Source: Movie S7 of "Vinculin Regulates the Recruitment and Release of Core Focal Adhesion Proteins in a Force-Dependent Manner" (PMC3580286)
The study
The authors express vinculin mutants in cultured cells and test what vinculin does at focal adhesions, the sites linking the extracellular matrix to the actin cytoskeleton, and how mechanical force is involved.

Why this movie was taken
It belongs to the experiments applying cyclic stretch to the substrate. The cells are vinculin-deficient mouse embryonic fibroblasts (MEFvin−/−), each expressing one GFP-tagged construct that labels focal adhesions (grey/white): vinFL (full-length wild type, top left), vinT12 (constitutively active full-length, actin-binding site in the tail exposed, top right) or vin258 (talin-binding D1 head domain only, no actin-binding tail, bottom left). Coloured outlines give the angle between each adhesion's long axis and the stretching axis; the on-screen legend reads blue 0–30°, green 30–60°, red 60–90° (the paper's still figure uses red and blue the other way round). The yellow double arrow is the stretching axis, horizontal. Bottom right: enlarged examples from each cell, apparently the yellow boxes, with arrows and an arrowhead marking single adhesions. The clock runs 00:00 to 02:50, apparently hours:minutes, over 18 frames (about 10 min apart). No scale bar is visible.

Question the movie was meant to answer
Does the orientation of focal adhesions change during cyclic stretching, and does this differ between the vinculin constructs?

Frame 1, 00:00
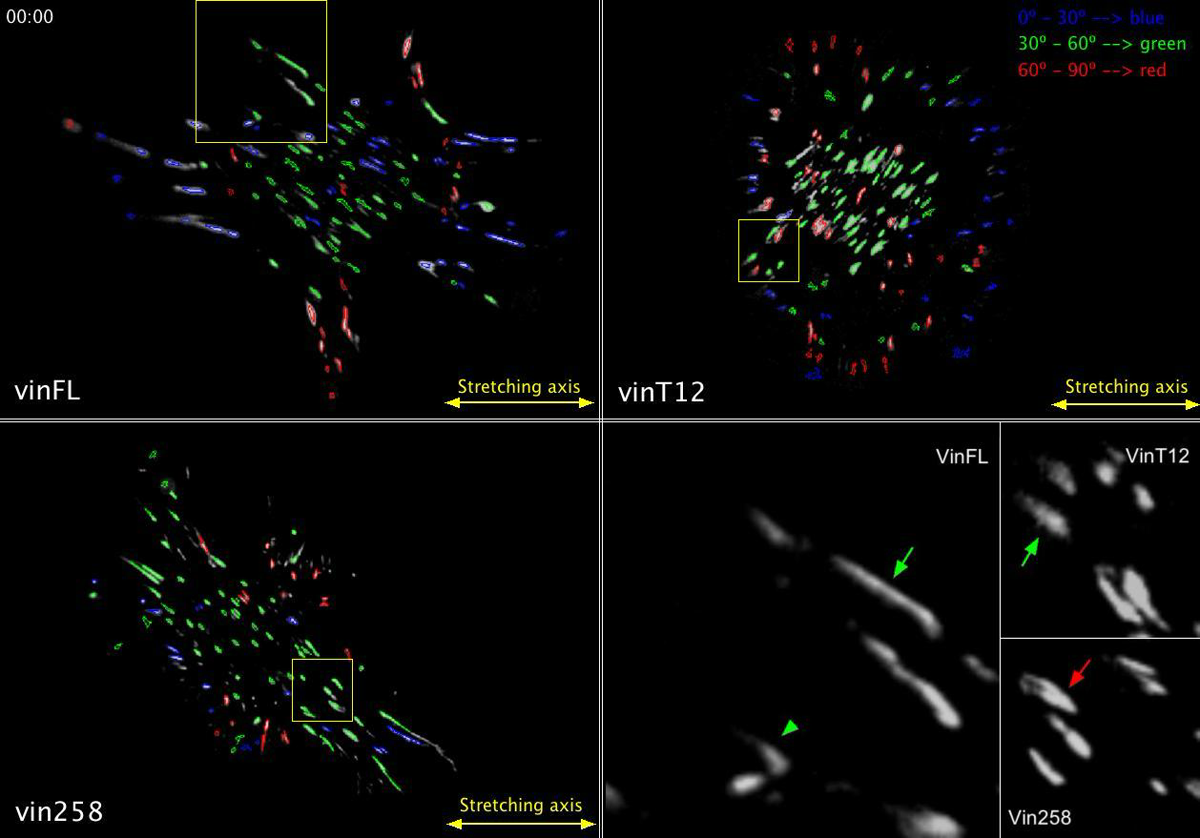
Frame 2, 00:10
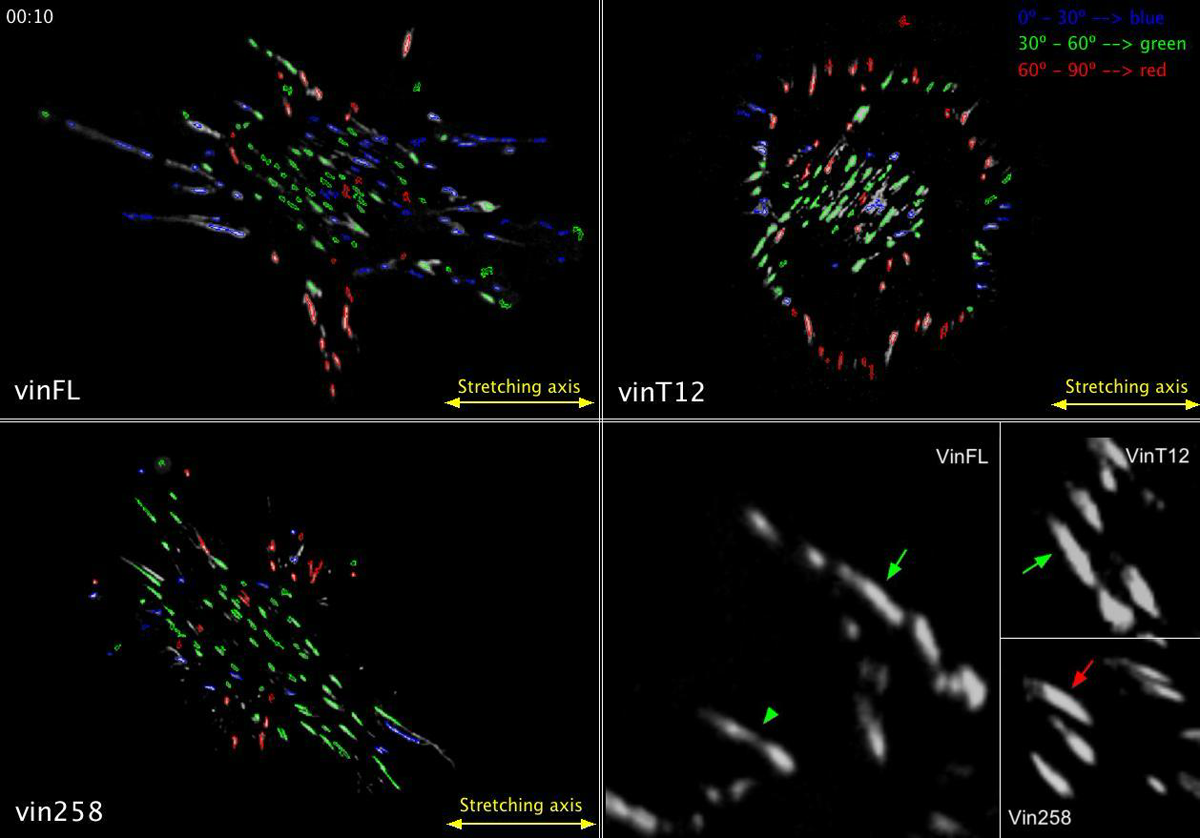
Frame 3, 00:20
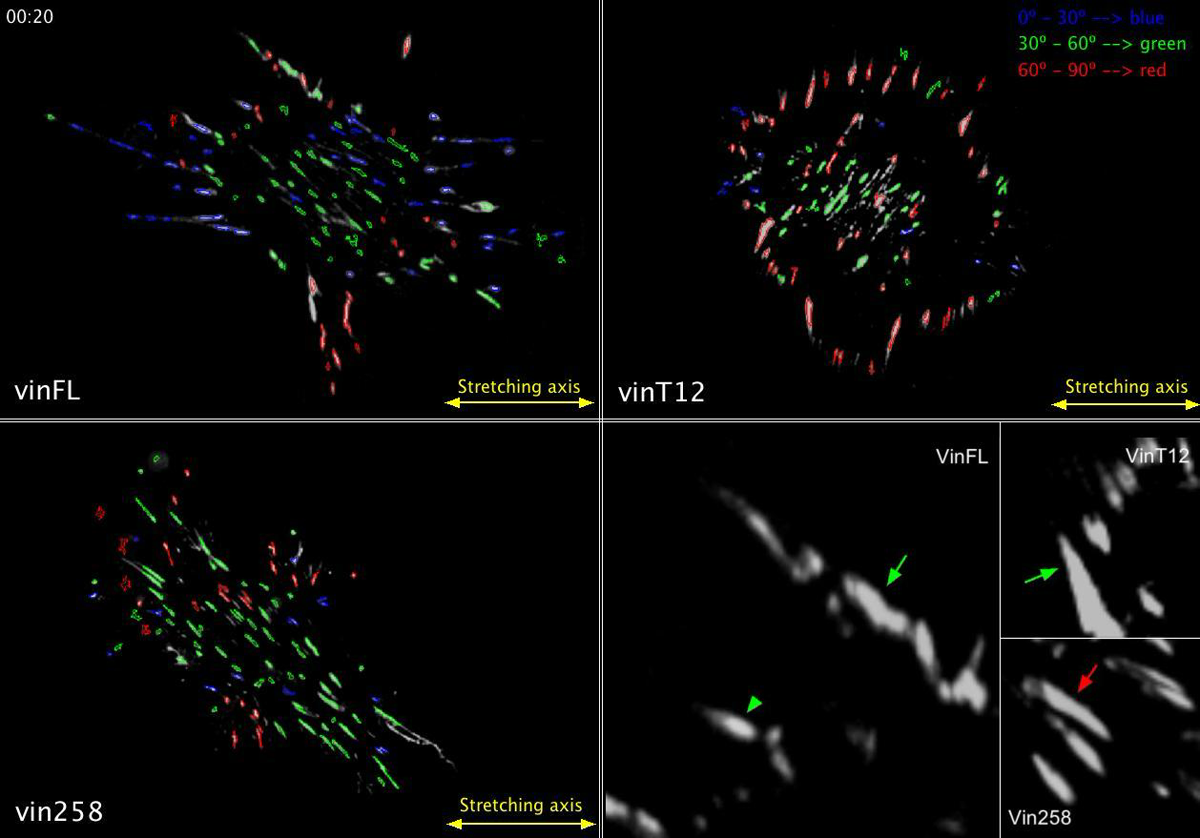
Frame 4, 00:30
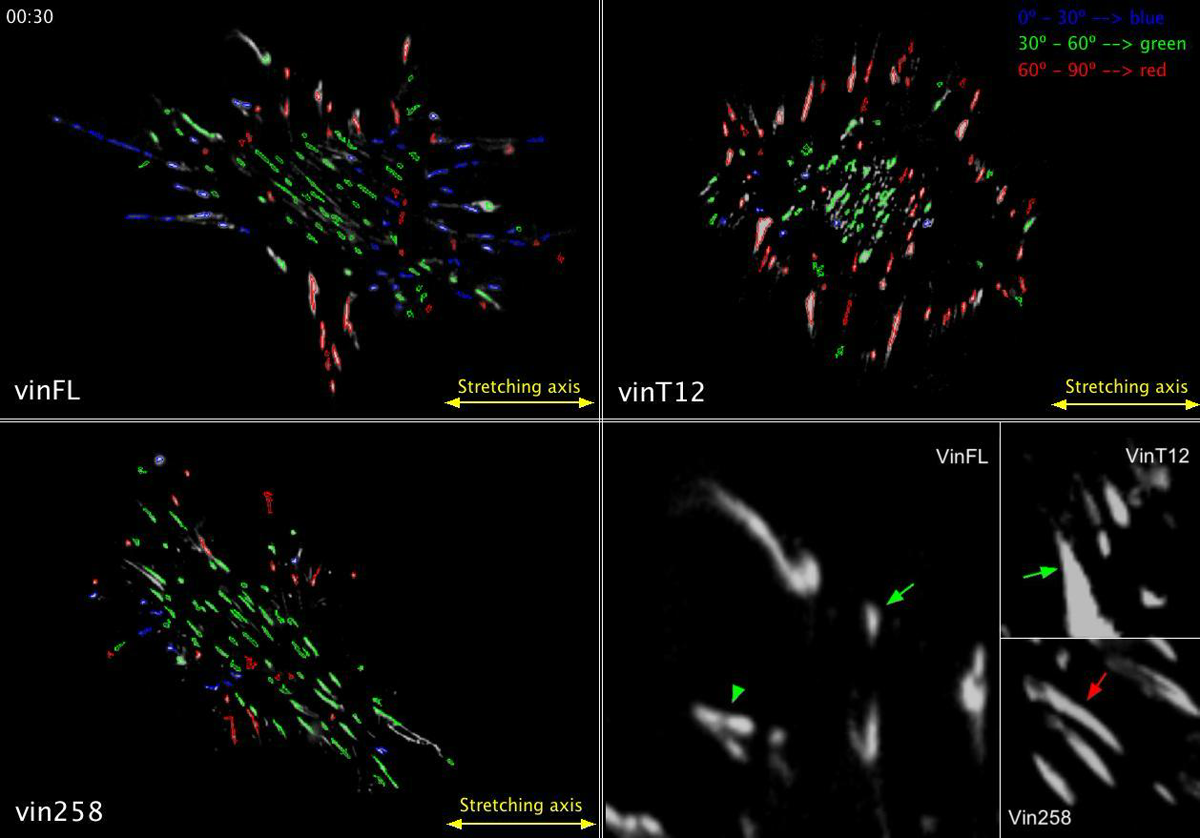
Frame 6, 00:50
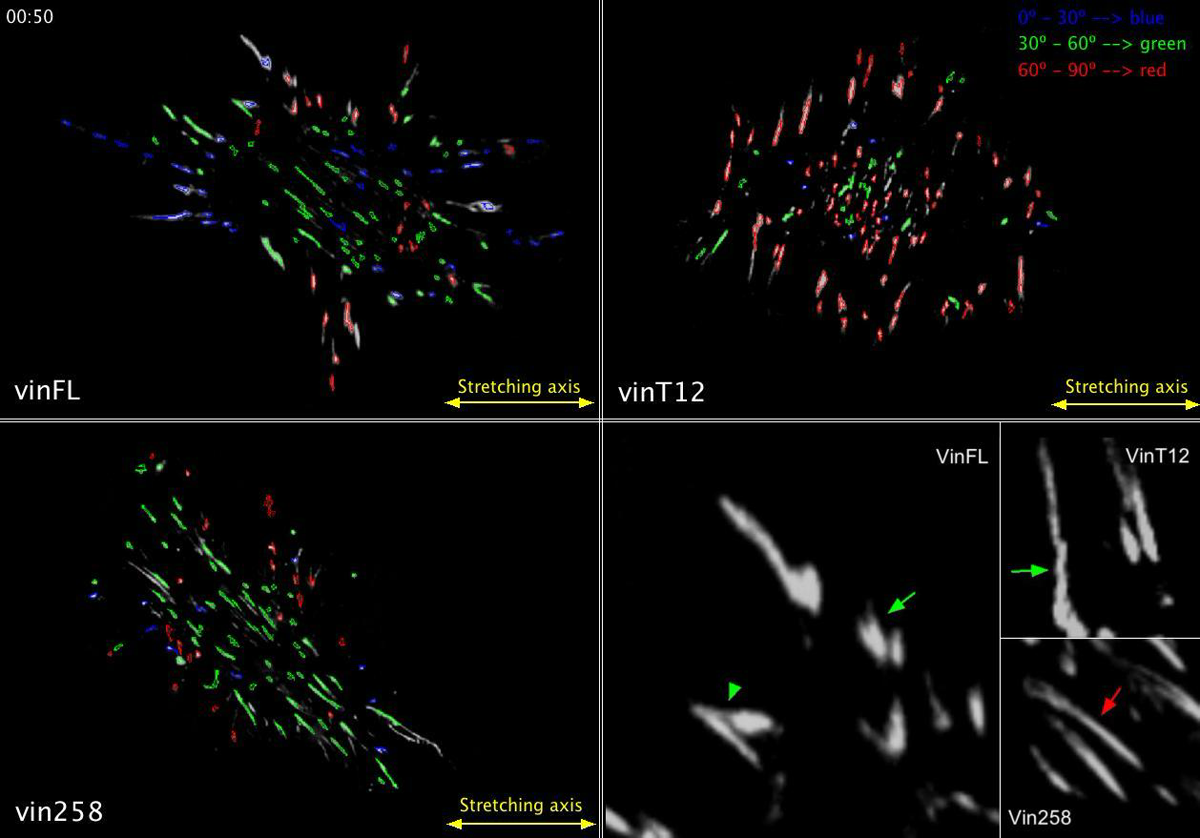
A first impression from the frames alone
Vin258 adhesion appears to lengthen mainly from one end, without turning. Frames: the end nearer the cell's upper-left body stays at almost the same inset position while the other end moves away along the same line. The arrowed adhesion at least triples in length and thins, and its neighbours also become long, thin and parallel. Knowledge: vin258 binds talin but lacks the actin-binding tail, and talin has its own actin-binding sites. Inference: one-ended growth would mean that directional pull or integrin recruitment persists without vinculin's actin link, while the ability to change direction does not. The growing end seems to face the cell's narrow tail. The inward or outward polarity is uncertain. Centripetal stretching into fibrillar-like adhesions and merging with adhesions ahead are alternatives.

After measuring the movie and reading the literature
Adhesions in one cell grow inward without turning
In the one stretched cell shown whose vinculin cannot grip actin, many anchoring spots gained length in the first 50 minutes at the end facing the cell centre with little turning; the movie's close-up makes this look outward because it was rotated by half a turn.

This rests on one cell. There is no unstretched vin258 recording and no actin, tension or fibrillar-adhesion marker, so whether stretch causes the growth, and what pulls, is untested.

What is seen: adhesions in the cell carrying vin258, which binds talin but not actin, are called static in the source. In the close-up, two of three adhesions changed length, not direction. The arrowed one lengthened 2.2-fold in an hour and thinned; its neighbour grew at least 2.5-fold, leaving a dim rear piece; the third retracted and faded. Start-to-end angles differed by 3 to 5 degrees. From frame 8 the arrowed adhesion joined another ahead, so its final threefold length is partly fusion.

The direction read from the close-up is wrong. It matches the whole-cell panel only after a 180-degree rotation, in six of six frames; the vinT12 close-up is flipped and the vinFL one upright. The growing end faces the cell centre, not the tail. The whole cell agrees early on: from frame 2 to 6, new length lay at the inner end in 18 of 21 radially aligned adhesions and at the outer end in one, from both halves of the cell, which drift cannot produce.

Several measurements limit this. The bias was not significant in one of six settings (6 v 3) or in frames 6 to 12 (11 v 8). Frame-to-frame tracking showed outer ends retreating and no mean net lengthening in the half containing the close-up; time reversal showed loss mainly at outer ends. Inward sliding is therefore mixed with elongation. The vinFL cell showed the same early bias (11 of 17), so loss of the actin-binding tail does not create it. Drug-treated vin258 cells showed no bias (6 v 6; 3 v 4), without a positive control.

The likeliest explanation is ordinary inward elongation and sliding along actin bundles through links other than vinculin's tail; this mechanism is inferred. The nearest paper opened reports elongation along actin bundles that depends on actin flow and tolerates reduced tension (PMC3726642). A paper titled as showing that the vinculin-actin link is dispensable for adhesion growth could not be opened.

The source reports only failed turning; Figure 6 shows longer adhesions without comment. What remains new is small: one description under stretch, and a warning that two of this movie's three close-ups are not in the same orientation as their cells.

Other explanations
1. Whole-adhesion inward sliding: real component; outer ends retreat about 1.2 px/frame and loss is mainly outer (16 v 5). Against it as sole mode: A and B in the inset do lengthen and leave a dim tail. About 30% as the main mode across the cell. 2. Maturation to fibrillar adhesions (inward, thin, long): sub-case; shape, direction and fibronectin coating fit, no marker; about 30%. 3. Fusion with adhesions ahead: shown for A from frame 8, but after 2.2x growth; the component test does not exclude merges, so it may inflate whole-cell inner gain; about 15% as main cause. 4. Outward growth toward the tail: excluded for A and B by inset rotation. 5. Drift, contrast or focus artefact: growth is opposite in direction in the two halves (9/10 and 9/11 inner), which drift cannot give; background-subtracted, filtered images limit intensity claims; under 5%. 6. Caused by stretch: cannot tell. 7. Specific to loss of the actin-binding tail: counted against by vinFL.

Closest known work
Nearest paper opened: PMC3726642 (passages): U2OS adhesions elongate along an actin bundle template, dependent on actin retrograde flow, growth rate unchanged by a 75% tension drop, rate peaked about 0.15 um/min. Same: elongation along an axis. Differs: no vin258, no stretch, passages read do not give end polarity. Left as new: only the description of inner-end lengthening without turning in 1 stretched vin258 cell. Not openable: PMC3704983 (Thievessen 2013), whose title (seen in a reference list) says the vinculin-actin interaction is dispensable for focal adhesion growth, which likely anticipates the main implication; PMC2099183 (Humphries 2007); PMC8335633 (Lu 2020, sliding focal adhesions by title). PMC4686655 (opened for word search only; abstract): talin ABS2 needed for adhesion maturation. PMC9462884 (word search only): fibrillar adhesions. PMC11217342 (abstract only): centripetal adhesion sliding with myosin-II accumulation. Goldyn 2009 (title only, source ref 13): adhesion sliding in force-induced polarisation; not found in the open collection.

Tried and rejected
First hand-drawn kymograph lines missed A and C; redrawn. Frame-to-frame end linking was noisy and did not show net lengthening in the right half; it is kept as evidence against, not discarded. Old/new overlap along the axis gave the inner bias; threshold, channel and time-reversal checks followed, 5 of 6 settings significant. Outward growth rejected by orientation matching. vin258-specific growth rejected by vinFL. Drug and migration movies uninformative. Scale bar read by eye in Figure 6A (5 um about 63 movie px) would put A's leading end near 0.04 um/min; approximate.

